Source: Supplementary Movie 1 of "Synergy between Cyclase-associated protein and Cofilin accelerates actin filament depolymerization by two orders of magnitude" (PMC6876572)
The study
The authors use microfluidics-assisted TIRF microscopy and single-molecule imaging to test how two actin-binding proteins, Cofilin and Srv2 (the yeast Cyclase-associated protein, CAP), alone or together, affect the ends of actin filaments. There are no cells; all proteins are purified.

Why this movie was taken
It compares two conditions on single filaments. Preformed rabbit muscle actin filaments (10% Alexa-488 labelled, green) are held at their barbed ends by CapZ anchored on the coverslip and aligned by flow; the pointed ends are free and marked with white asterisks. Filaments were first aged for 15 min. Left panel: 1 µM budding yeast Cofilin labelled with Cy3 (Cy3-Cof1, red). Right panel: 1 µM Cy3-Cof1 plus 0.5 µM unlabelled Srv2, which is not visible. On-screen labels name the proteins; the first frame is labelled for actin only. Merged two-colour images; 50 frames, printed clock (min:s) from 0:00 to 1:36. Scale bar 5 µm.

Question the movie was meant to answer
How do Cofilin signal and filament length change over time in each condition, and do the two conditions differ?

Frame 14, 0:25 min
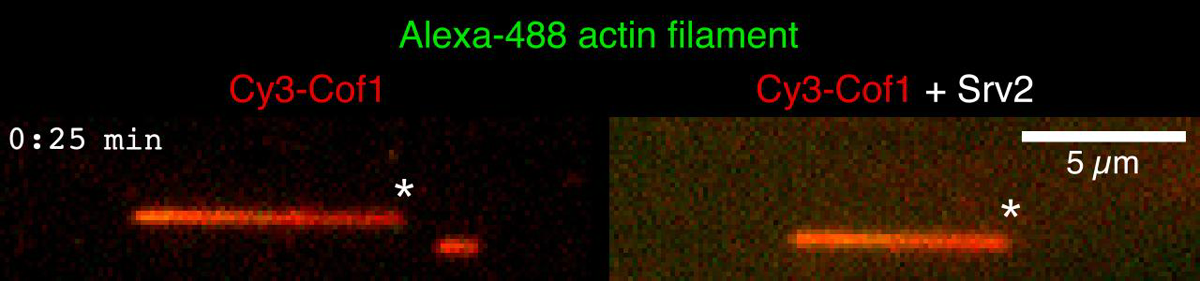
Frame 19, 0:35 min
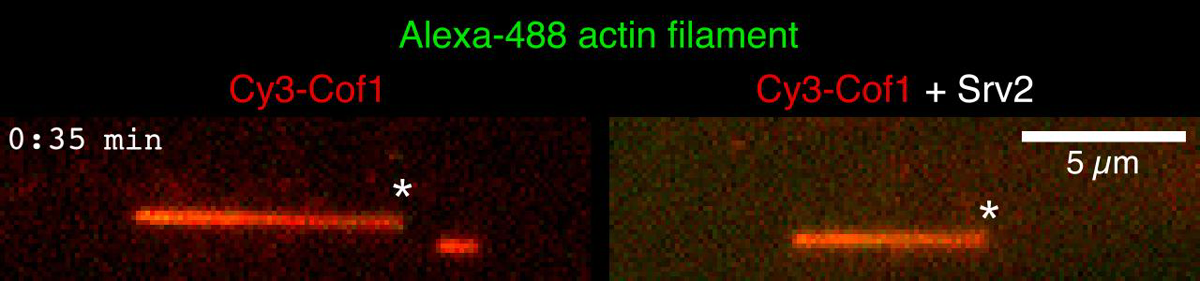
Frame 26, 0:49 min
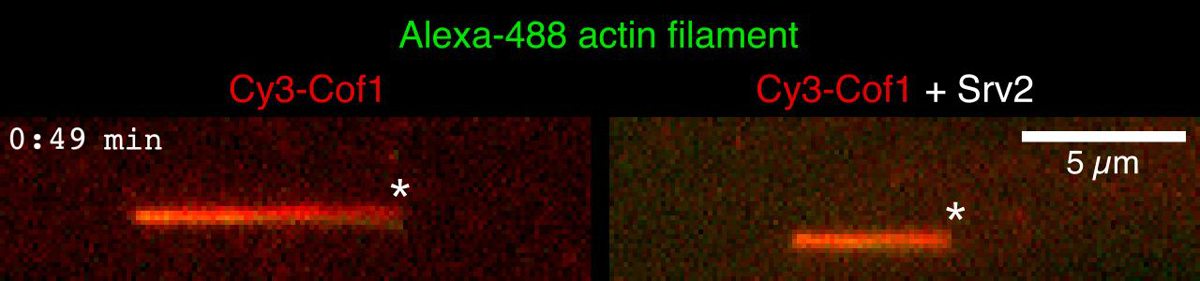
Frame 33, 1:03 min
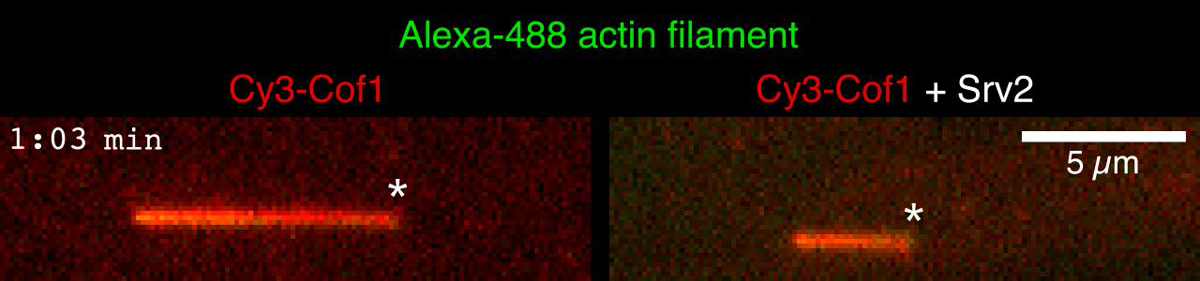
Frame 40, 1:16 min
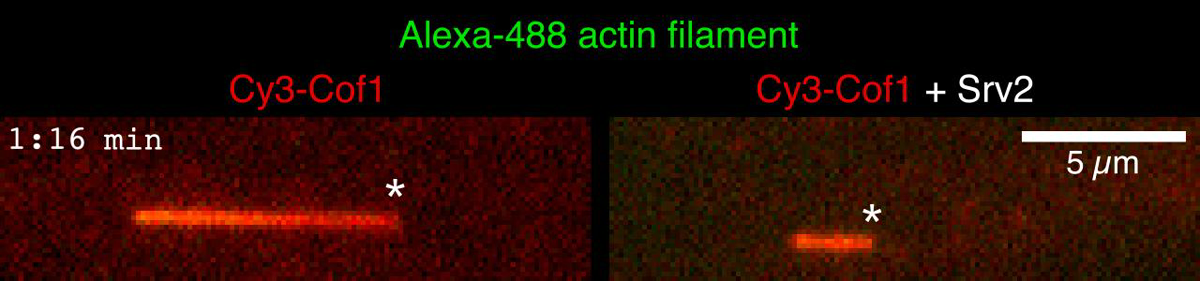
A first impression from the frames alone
A near-halt followed by a burst that brings the pointed end back to its average course. Seen: the end barely moves from about 0:53 to 0:59, and the steadily advancing asterisk overtakes it by 0:59. The end then loses roughly 0.65-0.7 µm (about 240-260 subunits) in 4 s and is level with the asterisk again at 1:03. The burst roughly makes up the length not lost during the halt. Known: light-induced actin dimers can interrupt depolymerisation. Inference: a simple block would release at the ordinary rate and leave the tip permanently behind. A catch-up suggests that the filament behind the block kept weakening, or that it broke just behind the blocked tip and shed that stretch as one or a few pieces. It could also be chance, since this is one event and the asterisk is probably a drawn, interpolated marker. The later near-halt at 1:26-1:30 shows no clear catch-up before the movie ends.

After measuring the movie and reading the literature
Shrinking actin end pauses, then shrinks faster briefly
One actin filament being dismantled by Cofilin and Srv2 stopped shrinking for about six seconds and then shrank more than twice as fast as its average for four seconds; this happened once, nothing shows that the burst repays the pause, and the paper already reports stop-and-go shrinking at lower Srv2.

The pointed end of the filament with Cofilin and Srv2 does stall and then shorten quickly, once. Between frames 28 and 31 it recedes 0.06 µm in 5.9 s. Over the next 3.9 s it loses 0.68 µm, about 250 subunits, at 64 subunits/s, against a mean of 27. The anchor and the Cofilin-only tip scatter by about 1 px, and a constant rate with 1.2-1.8 px noise does not produce the sequence. The green channel also halts, but with a smaller burst and much more scatter. The first reader's description stands.

The meaning given to it is not supported. The asterisk is a drawn marker moving at three fixed speeds, with one straight run from frame 24 to 40, so being level with it is not a return to a biological course. Measured against the fast run just before the halt, the tip stays 13-15 px behind; against frames 18-28 it is level; against frames 12-28 it is ahead. Of two near-halts, one is followed by a burst. Slow stretches are not reliably followed by fast ones (-0.07 by fit, -0.30 by threshold, neither significant), but with one or two events this test would miss true catch-up about half the time. The exact sequence is rare in shuffled steps (0.25-0.5%) but was chosen after being seen; a general pause-then-burst occurs in 7-12%. No departing piece is visible.

The source paper reports stop-and-go shortening at low Srv2, with productive and unproductive binding events, and velocities that include this burst. I think irregular shortening with a chance order is the likeliest account, at about even odds. My simple version of the paper's binding model does not settle it: it can produce the event, but almost never together with the measured step scatter. Srv2 is invisible here, so the cause is untested. A light-induced actin dimer is a serious rival for the halt; the companion paper discarded filaments with possible pauses, citing that mechanism.

The other movies cannot test a repeat: two pause-burst windows appear in movie 3, where noise alone gives 2.2. Fig. 1e plots the present filament too coarsely to show the event.

What remains is one real example of a known kind of irregular shortening, at near-saturating Srv2. Catch-up is neither shown nor excluded.

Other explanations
1. Photo-induced actin dimer blocks the tip, then irregular loss resumes (about 30%). For: 10% labelled actin under illumination; the companion paper discarded filaments with possible pauses, citing Niedermayer 2012; this filament's mean of 27 subunits/s is at or below the lowest points for this condition in Fig. 1c, read by eye. Against: it does not itself predict a fast burst. Needed test, not possible here: vary light dose.
2. Weakening behind the block or shedding of oligomers, giving true catch-up (about 8%). For: the burst is over twice the mean rate; Fig. 5a of the paper draws release of Cofilin-bound oligomers as a possibility. Against: 1 of 2 near-halts is followed by a burst; pause-burst correlation is -0.07 (p=0.55) by fit and -0.30 (p=0.16) by threshold. That test is weak: simulated catch-up would be detected in 41% of tracks with one event and 57% with two. The return depends on the baseline: against frames 23-28 (44-45 subunits/s) the tip stays 13-15 px behind at frame 33; against frames 18-28 it is level within 2.3 px; against frames 12-28 it is 7-9 px ahead. No departing fragment is visible in frames 28-34, though 2 s frames could miss one.
3. Imaging or tracking artefact as main cause (about 10%). For: frame 31 is brighter, with an on-axis excess beyond the tip (z about 3; frames 17, 21 and 23 are similar), and green shows a smaller burst. Against: the length loss is permanent and the anchor is steady.

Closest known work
Nearest: PMC6876572 (source, opened). Same reaction, with rapid episodes between slow periods and unproductive Srv2 binding. What is left as new is only one example at 0.5 µM Srv2, where the paper shows no resolved pauses, and the order halt-then-burst.
PMC6876575 (companion, opened by passages): discarded filaments with possible pauses, citing Niedermayer 2012 (PNAS), known to me here only from that citation; no catch-up in the passages found.
PMC4443854 (opened by passages): reports no bursts with Coronin, Cofilin and AIP1, and discusses Kueh et al. 2008, whose title reports disassembly in bursts; different proteins.
PMC2483518 (Kueh 2008): tried, not open.
PMC10692737 (word search): no match for pauses or bursts; barbed ends.
PMC13703239 (passages): none on pauses or bursts in the returned text.

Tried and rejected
Repeated or spliced frames: none. Anchor drift: SD 0.9 px. Constant rate plus noise: rejected at 1.2-1.8 px. Visible fragment: none in frames 28-34. Asterisk as the mean course: rejected, it is drawn piecewise linear. Systematic catch-up: not found, but power is only 41-57% for one or two events. Simple two-class Srv2 binding model: fails the joint match. Movie 3 as a repeat: its pause-burst correlation of -0.28 is no stronger than noise alone gives (mean -0.49). An early marker detector picked up the scale bar and was replaced; half-height values for frames 1-10 in a check failed and were not used.

